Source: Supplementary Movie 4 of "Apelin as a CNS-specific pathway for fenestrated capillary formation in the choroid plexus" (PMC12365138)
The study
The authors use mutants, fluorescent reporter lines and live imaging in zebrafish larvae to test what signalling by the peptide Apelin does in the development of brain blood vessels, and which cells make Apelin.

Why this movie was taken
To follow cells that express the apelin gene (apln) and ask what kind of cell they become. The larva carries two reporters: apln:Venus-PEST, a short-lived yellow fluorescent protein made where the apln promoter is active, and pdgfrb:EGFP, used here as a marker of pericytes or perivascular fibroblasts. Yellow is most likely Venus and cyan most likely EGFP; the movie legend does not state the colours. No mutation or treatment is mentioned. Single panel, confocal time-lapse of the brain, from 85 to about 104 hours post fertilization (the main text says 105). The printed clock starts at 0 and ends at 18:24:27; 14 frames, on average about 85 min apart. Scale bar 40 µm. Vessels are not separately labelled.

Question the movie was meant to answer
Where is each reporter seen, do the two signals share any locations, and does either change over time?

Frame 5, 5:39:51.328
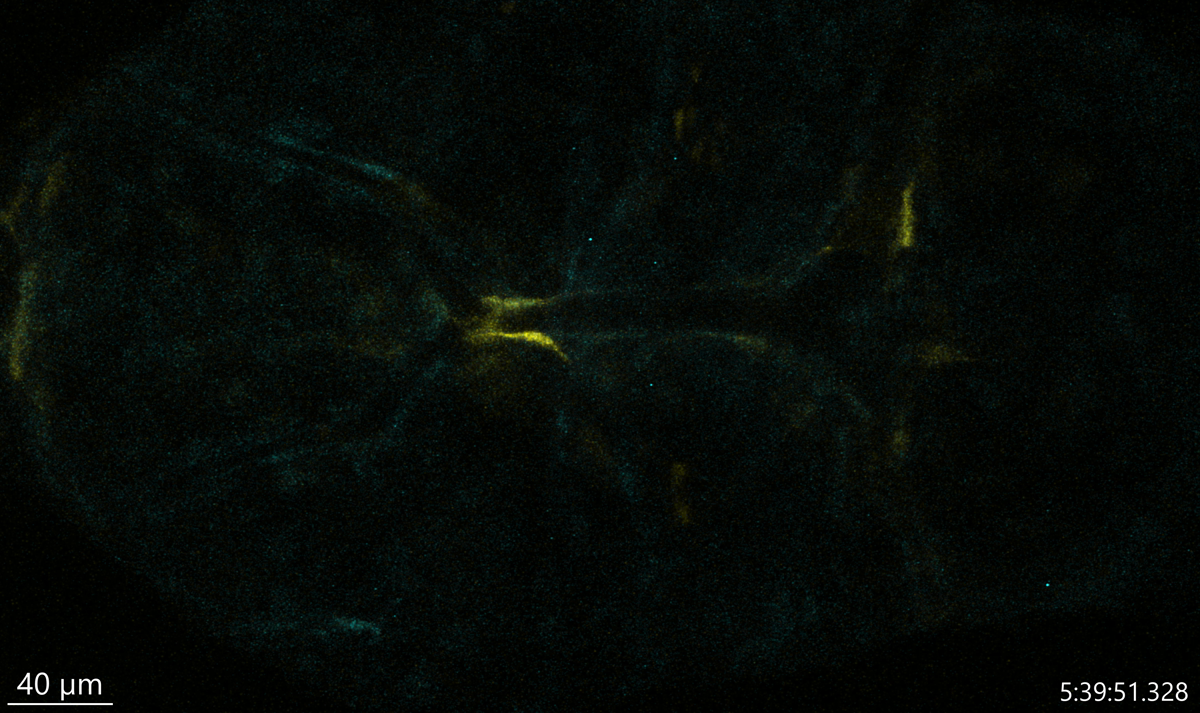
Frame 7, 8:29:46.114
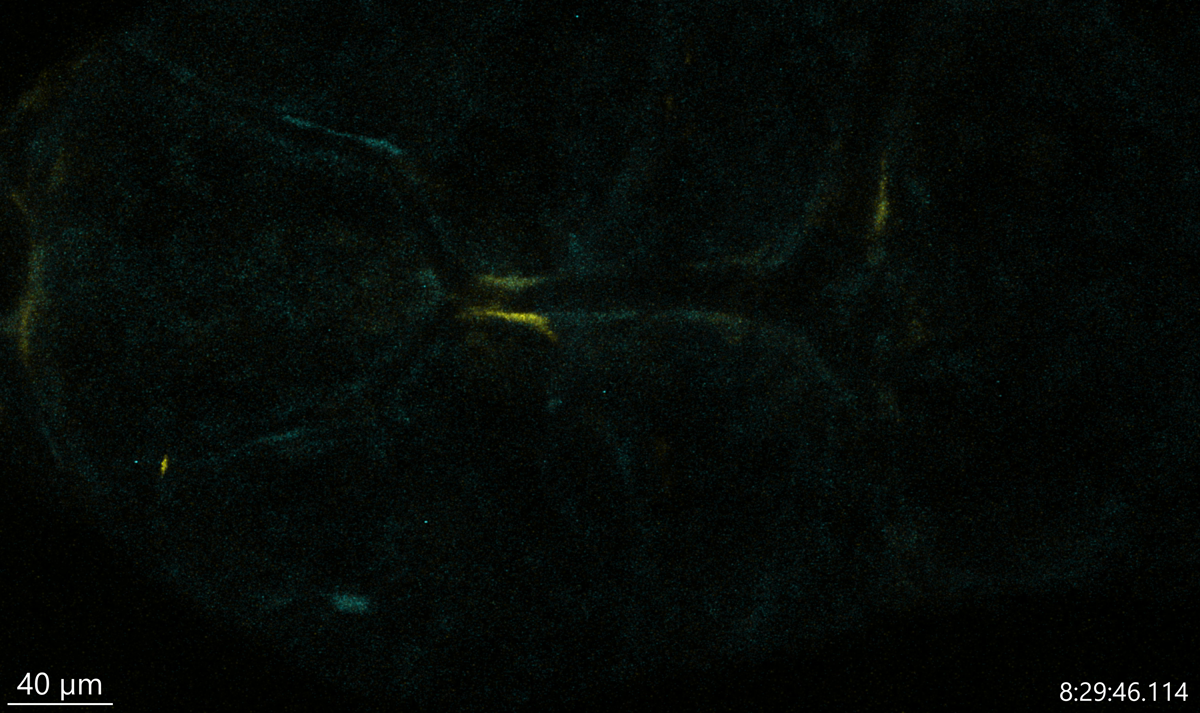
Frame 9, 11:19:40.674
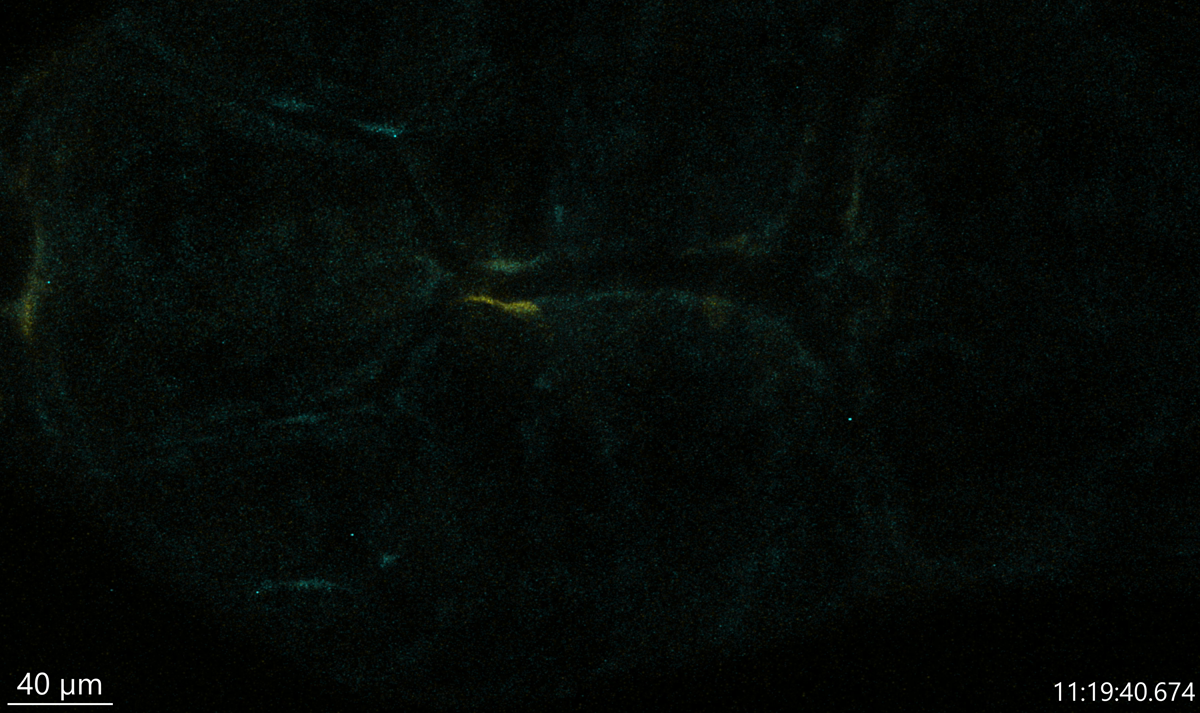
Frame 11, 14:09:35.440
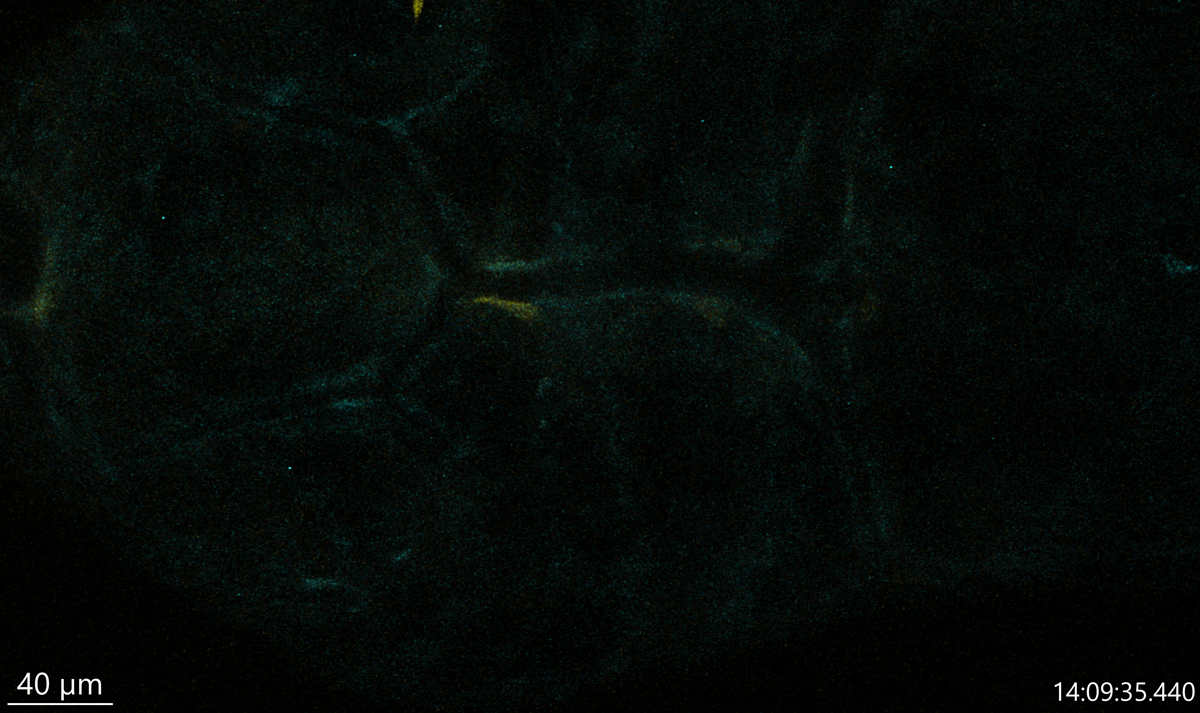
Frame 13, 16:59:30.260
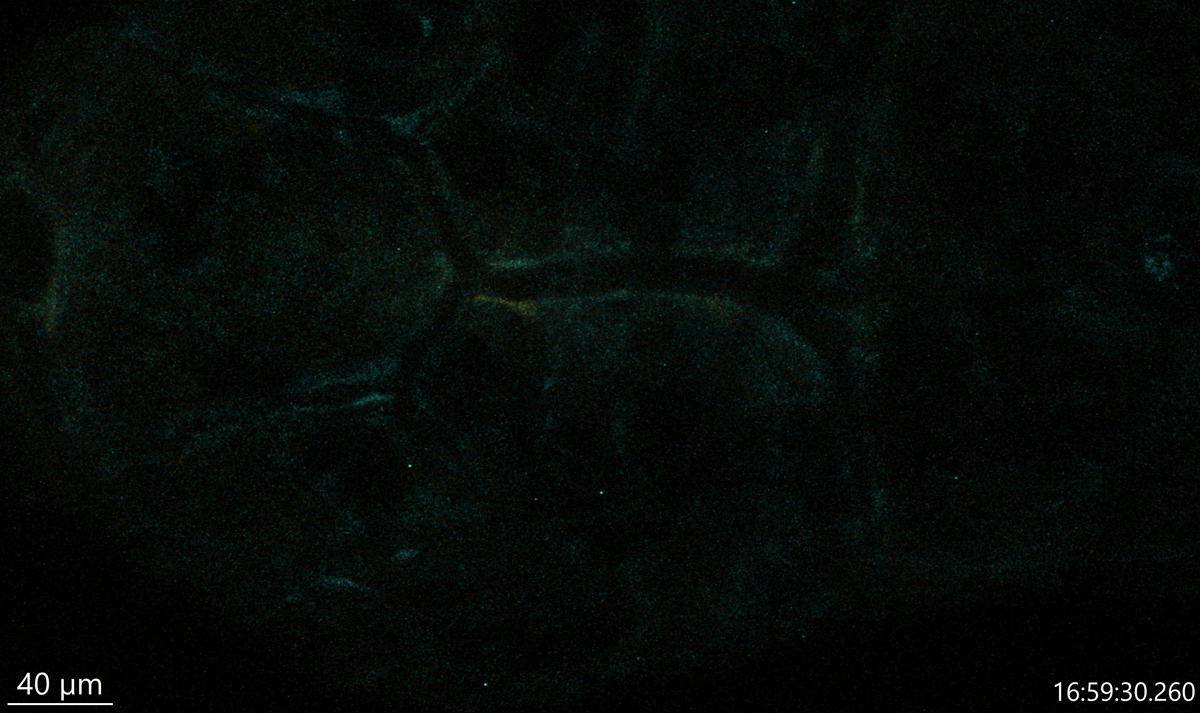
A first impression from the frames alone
Paired wall strips take different reporter paths, and the last bright cells are on opposite sides at different levels. In the frames, one anterior strip goes from Venus-dominated through mixed to an EGFP line by about 11-14 h. Its partner stays Venus-dominated and dims to a trace without becoming an EGFP line. In the crossing band, the long-lasting Venus cell lies on the side of the strip that lost Venus early. Inference: a simple roll of the head would favour one side at both levels, and the strip that lost Venus is still in focus because its EGFP is visible. The notes put this down mostly to possible tilt, but cell-by-cell silencing of apln, with only some cells sharing pdgfrb identity, fits better. A more complex tilt or stacked neighbouring cells could still explain it.

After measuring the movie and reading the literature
One side of a vein loses apelin reporter later
In the one fish filmed with both reporters, the apelin reporter faded roughly five hours later on one side of a brain vein than on the other, while a perivascular-cell reporter was detected along both sides from the start and ended about twice as bright on the side that faded first.

What cannot be tested comes first. The movie is a single rendered projection of one larva, with no z-stack, unmixing or cell label. The claim rests on one pair of strips, and the matching pair in the other apln:Venus larva (Movie 3) does not show it.

Within this larva the unequal fading is real. Two Venus-bright strips flank the anterior midline vein. After registration the upper falls to half by 5.8 h and to nothing by the end; the lower reaches half at 10.1 h. The lower is later to 20% in 6 of 6 samplings and to half in 5 of 6, and lags about 6 h to the same absolute level, so starting brightness is not the reason. Early lower pixels are near the display ceiling, which may flatten the plateau. I cannot tell late shut-off from slow decline: in the same time windows the lower strip decays about half as fast.

The colour change misleads. A signal in the EGFP channel lies along both strips from frame 1. In the upper it rises 1.3-1.6x. In the lower it falls or rises depending on the bleed value, and ends near the level of the bare wall. The late two-fold difference between strips is measured, but plain wall EGFP shifts in the same direction in the last two frames, so tilt may add to it.

In the crossing band, the long-visible cell is indeed on the upper side, but it began 2.4 times brighter, the pair have similar half-times, and it ends with EGFP. So the opposite-sides argument is weak, and lasting Venus does not mark a cell without pdgfrb reporter. The identity half of the reader's inference is not supported.

Movie 3 repeats uneven fading among sites, but its survivors lie on one side.

The paper arrows the upper strip in Supplement Fig. 8b and says 'some' cells lose apln while raising pdgfrb. The lagging partner is pictured there without comment. Subset conversion from low-pdgfrb perivascular fibroblasts is known in the trunk (PMC7644104). What is left as new is one measured lag.

Seen: the lag, the early EGFP-channel signal, the late EGFP contrast. Untested: apln transcription, one cell per strip, fate, and any link to side. The finding is a modest, single-larva detail, best checked in full stacks from several larvae with unmixed channels.

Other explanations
1) Tilt, depth or focus. About 20% as main cause. For: 72 px drift, projections only, late posterior-wall EGFP shift in the matching direction, survivors in Movie 3 on one side. Against: upper EGFP rises while its Venus goes to zero; EGFP tissue level beside the two strips stays at 10-13 on both sides.
2) Display ceiling flattening the early lower plateau. About 15% as a large contributor. For: values near the ceiling in f1-4. Against: flanks, far below the ceiling, still give a later 20% time in 3 of 3 samplings, and the equal-level lag at 40 is well below it.
3) Uniform bleaching. Under 5% for the difference between neighbours; may add to the global decline.
4) Bleed and display mixing. Cannot make upper B rise as Venus falls, but explains the upper strip's late residual R and could explain some or most of the early EGFP in the lower strip (b=0.09 leaves 3.5 of 15).
5) Stacked neighbours: Venus fibroblast over a separate pdgfrb wall cell. About 30%, not excluded. For: lower EGFP about equals bare wall. Against, upper strip: ridges coincide, though below the resolution needed for one cell.
6) Starting brightness only. Explains much of the band pair; not the strips at equal level.

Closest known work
Nearest: the source itself, PMC12365138 (opened): the same two strips pictured, the yellow-to-cyan change reported for one cell and 'some' cells. Left as new: the measured lag between the strips (1 pair), and detectable EGFP in the upper strip at the start.
PMC7644104 (opened): zebrafish trunk; pdgfrb:GFP is low in perivascular fibroblasts and high in pericytes; about 8% of low cells slowly raise GFP, and some col1a2:GFP cells lose it while gaining the pericyte reporter. Same kind: only a subset converts, from a low-pdgfrb state. Differs: trunk, no apln, no facing-wall timing.
PMC11081496 (opened): brain pericyte precursors express nkx3.1 before pdgfrb. Differs: no apln, no left-right timing in passages read.
PMC7840183 (opened): meningeal fibroblast-like cells near this vein express Vegfs. Differs: no reporter fading in passages read.
PMC3682100 (not opened; abstract opening): endothelial apelin knockdown linked to vessel maturation; different cell type.

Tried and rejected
Withdrawn after rechecking: 'same decay, pure five-hour delay' (same-window half-lives differ about two-fold) and 'clipping negligible' (near-ceiling values in f1-4). Rejected: a rule that high EGFP goes with early Venus loss; brightness-only for the strips. Not used: Movie 4 posterior wall Venus traces (noisy; half-times about 1.5 h on both sides, so no lag seen there). Movie 3 after local re-registration: anterior pair equal to 5-8 h, then the lower falls further (0.10 and 0.27 at 12.9 h); posterior walls reach half at roughly 6 h (upper) and 4.5 h (lower). Its frames 12-13 and the 'fork lower' and 'PCeV upper left' boxes pick up neighbours. Searches for apln in perivascular cells found only the source. Movies 1, 2, 5 and 6 do not carry these reporters and were not opened.

